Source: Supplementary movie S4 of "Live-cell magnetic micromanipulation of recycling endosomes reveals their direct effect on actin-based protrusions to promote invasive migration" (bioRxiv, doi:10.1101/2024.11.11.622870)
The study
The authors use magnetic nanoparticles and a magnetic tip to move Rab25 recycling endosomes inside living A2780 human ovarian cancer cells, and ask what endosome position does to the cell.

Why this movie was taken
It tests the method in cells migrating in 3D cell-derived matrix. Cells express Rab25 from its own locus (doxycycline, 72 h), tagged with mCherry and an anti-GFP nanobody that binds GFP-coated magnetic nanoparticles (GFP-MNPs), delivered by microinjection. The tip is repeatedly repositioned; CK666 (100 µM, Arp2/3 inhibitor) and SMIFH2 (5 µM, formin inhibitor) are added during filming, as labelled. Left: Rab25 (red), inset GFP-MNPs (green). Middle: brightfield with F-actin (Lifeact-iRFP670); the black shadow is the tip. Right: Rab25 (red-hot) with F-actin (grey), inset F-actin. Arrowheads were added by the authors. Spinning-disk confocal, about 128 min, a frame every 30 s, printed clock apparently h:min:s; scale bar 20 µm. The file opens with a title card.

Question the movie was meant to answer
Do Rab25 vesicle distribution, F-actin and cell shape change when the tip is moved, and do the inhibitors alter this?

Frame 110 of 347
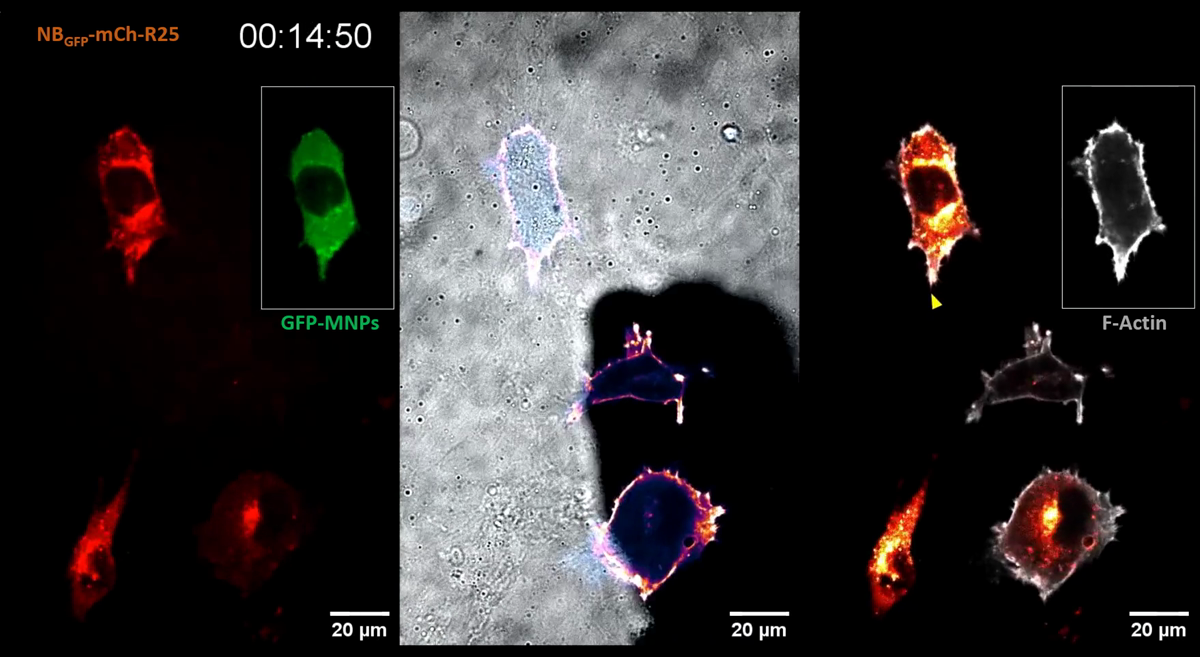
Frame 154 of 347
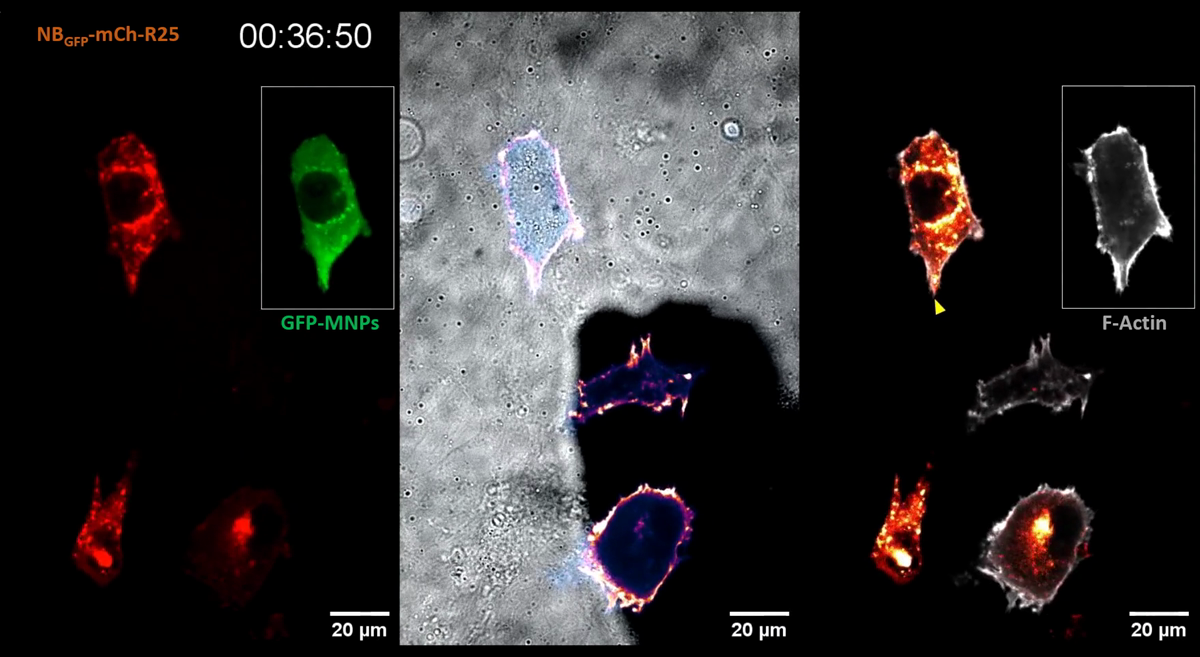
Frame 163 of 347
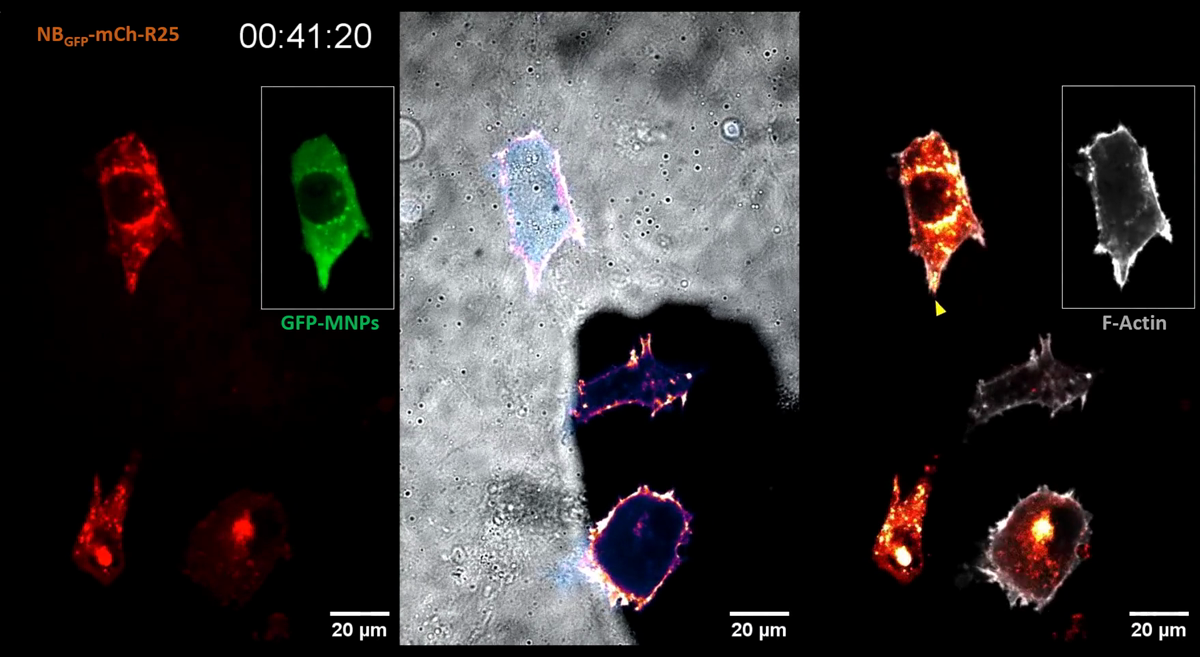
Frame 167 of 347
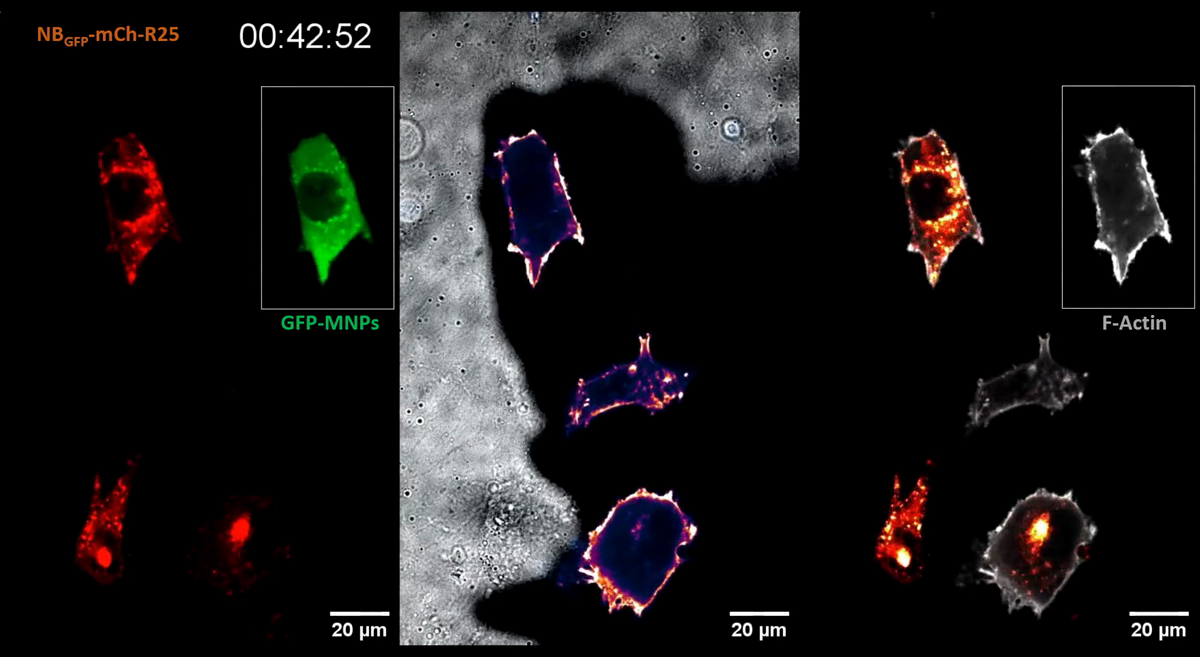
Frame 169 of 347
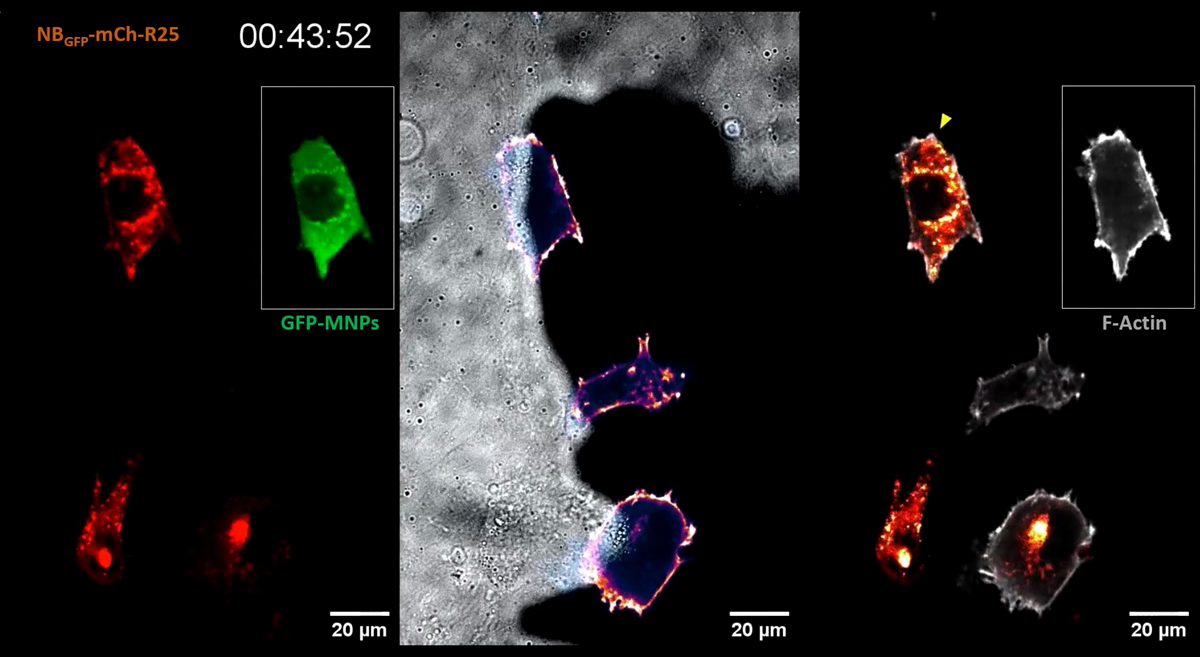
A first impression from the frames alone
Growth toward the magnet tracks the diffuse particle cloud better than Rab25 accumulation. Seen: GFP-MNPs enrich smoothly in the magnet-facing end (110-163), fade from it when the tip moves (167-204) and return (214-347). Rab25 instead gathers on the tip-side flank, which grows no protrusion except at its corner. Inference: much of the force may act on free particles or on endosomes too small to resolve, so crowding, tension or membrane load from particles could contribute to actin growth independently of Rab25. Local thickness may exaggerate the GFP enrichment, and few Rab25 vesicles might suffice.

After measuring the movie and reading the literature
Particle cloud swells with process, not shown causal
In one cell the magnetic-particle haze follows the magnet-facing process better than Rab25 in only one of four filming blocks, and there it follows the width of the process so closely that size alone could explain it; the paper's control cells show particle load without growth.

The injected cell holds a smooth GFP haze and bright Rab25 puncta that also carry GFP. The first reader proposed that growth follows the haze, while Rab25 gathers on a flank that does not protrude, so particle load might itself drive actin.

Two tests that would settle cause cannot be run here: a cytosolic volume dye, and untargeted particles in this matrix for long enough. What follows is one cell in four filming blocks.

The observation is true of the first block. From frame 110 to 163 the haze tracks the process tip better than Rab25 in six of six measurement regions. It is not general. Under CK666 the two channels do about equally well in fixed regions, and under SMIFH2 the answer reverses with the choice of region. At the growing top end in frames 174-204 neither channel accumulates. GFP therefore wins in every region in one block of four. My own earlier claim of a reversal is withdrawn, because the tip-following region slid into thicker cytoplasm as the process shortened.

Even in the first block the haze follows process width more closely (rho 0.96) than tip position, and little link to the tip remains with width held constant (0.08). A cytoplasm-filling signal would behave like this. Width does not explain the other blocks, except partly SMIFH2, and widening could itself be part of growth, so this is a confound and no proof.

The flank contrast is weaker than it looked. GFP is as one-sided there as Rab25, and the sudden shift at frame 163/164 is a display change.

On cause, other data speak against particle load. In S1, one cell, particles saturate a corner and cortical actin does not advance. The paper scores about 30% of 19 control cells growing against about 80% of 27 Rab25 cells, and about 38% of 22 with inactive cytosolic Rab25. Three-dimensional gradients with mCherry or membrane-free Rab25 gave no outgrowth, and retraction proceeds under integrin block despite sustained attraction. These 3D controls are few and short, so a minor contribution of load is not excluded. A few Rab25 endosomes may well suffice, as the reader allowed.

One loose end remains. Both ends shrank as the magnet arrived and never regrew past their first positions, so recovery from contraction may account for some growth. Mock tip moves, a volume dye and more cells would decide it.

The particle gradient is already marked in Fig. 3, and the particle-only alternative is already controlled for in the paper. The block-by-block comparison is the only addition.

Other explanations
(a) Particle crowding, tension or membrane load contributes independently of Rab25. For: 110-163 in 6 of 6 regions; fixed-region trends later; about 30% of control cells do grow (Fig. 1D), although no particle-free baseline is shown. Against: S1 (1 cell), Fig. 1D, Fig. 2D DN/dC, Fig. S7A and S7C. As main cause about 5%; as a minor contributor in 3D about 15%.

(b) A few Rab25 endosomes or unresolved Rab25 suffice. For: terminal puncta average 2.0, 1.0, then 3.8 over frames 110-163; Rab25 rises in 3 of 4 tip regions. Against: Rab25 barely rises in the 2 fixed regions. Not excluded, about 50%, and compatible with the best explanation.

(c) Regrowth after magnet-induced contraction. For: process tip 211 px, then 193, then only 207; top end 3, then 41, then 24. Against: the regrowing end changes with tip position; a small dark object, perhaps the defocused tip, is already near in 77-103. About 30% as a substantial part.

(d) Display: proven for the 163/164 flank jump only. Black clipping and bleaching also weaken all Rab25 comparisons after 164.

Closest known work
Nearest: PMC12227070 (Sci Adv 2025, the published version; one passage opened). Same text and movie: an mCherry/GFP-MNP gradient in CDM had no noticeable effect on actin in control cells. Left as new: only the per-block comparison of edge, width, particles and Rab25 in one cell.
PMC8471295 (Nanomaterials 2021, passages opened): free microinjected magnetoferritin redistributes reversibly; vesicle-trapped particles are slow and do not relax. Same two pools; differs in HeLa cells, no Rab25, no protrusion readout.
PMC4650671 (cytosolic pressure in lamellipodia; abstract only): a possible route for load; no particles.

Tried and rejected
Rejected: my first reading that GFP and growth run opposite ways under CK666 and SMIFH2; it holds only in tip-following regions. Whole-movie ratios, because display scaling steps at block boundaries. Edge velocity against enrichment or its rate: weak, no consistent leader; 5-frame changes also weak for GFP (0.20, 0.07, -0.08, -0.15). S1 mask edge and fixed actin threshold, which merged neighbours; the cortical line was read from the kymograph image by eye. A step near S1 frame 393 looks like a splice and was not used.

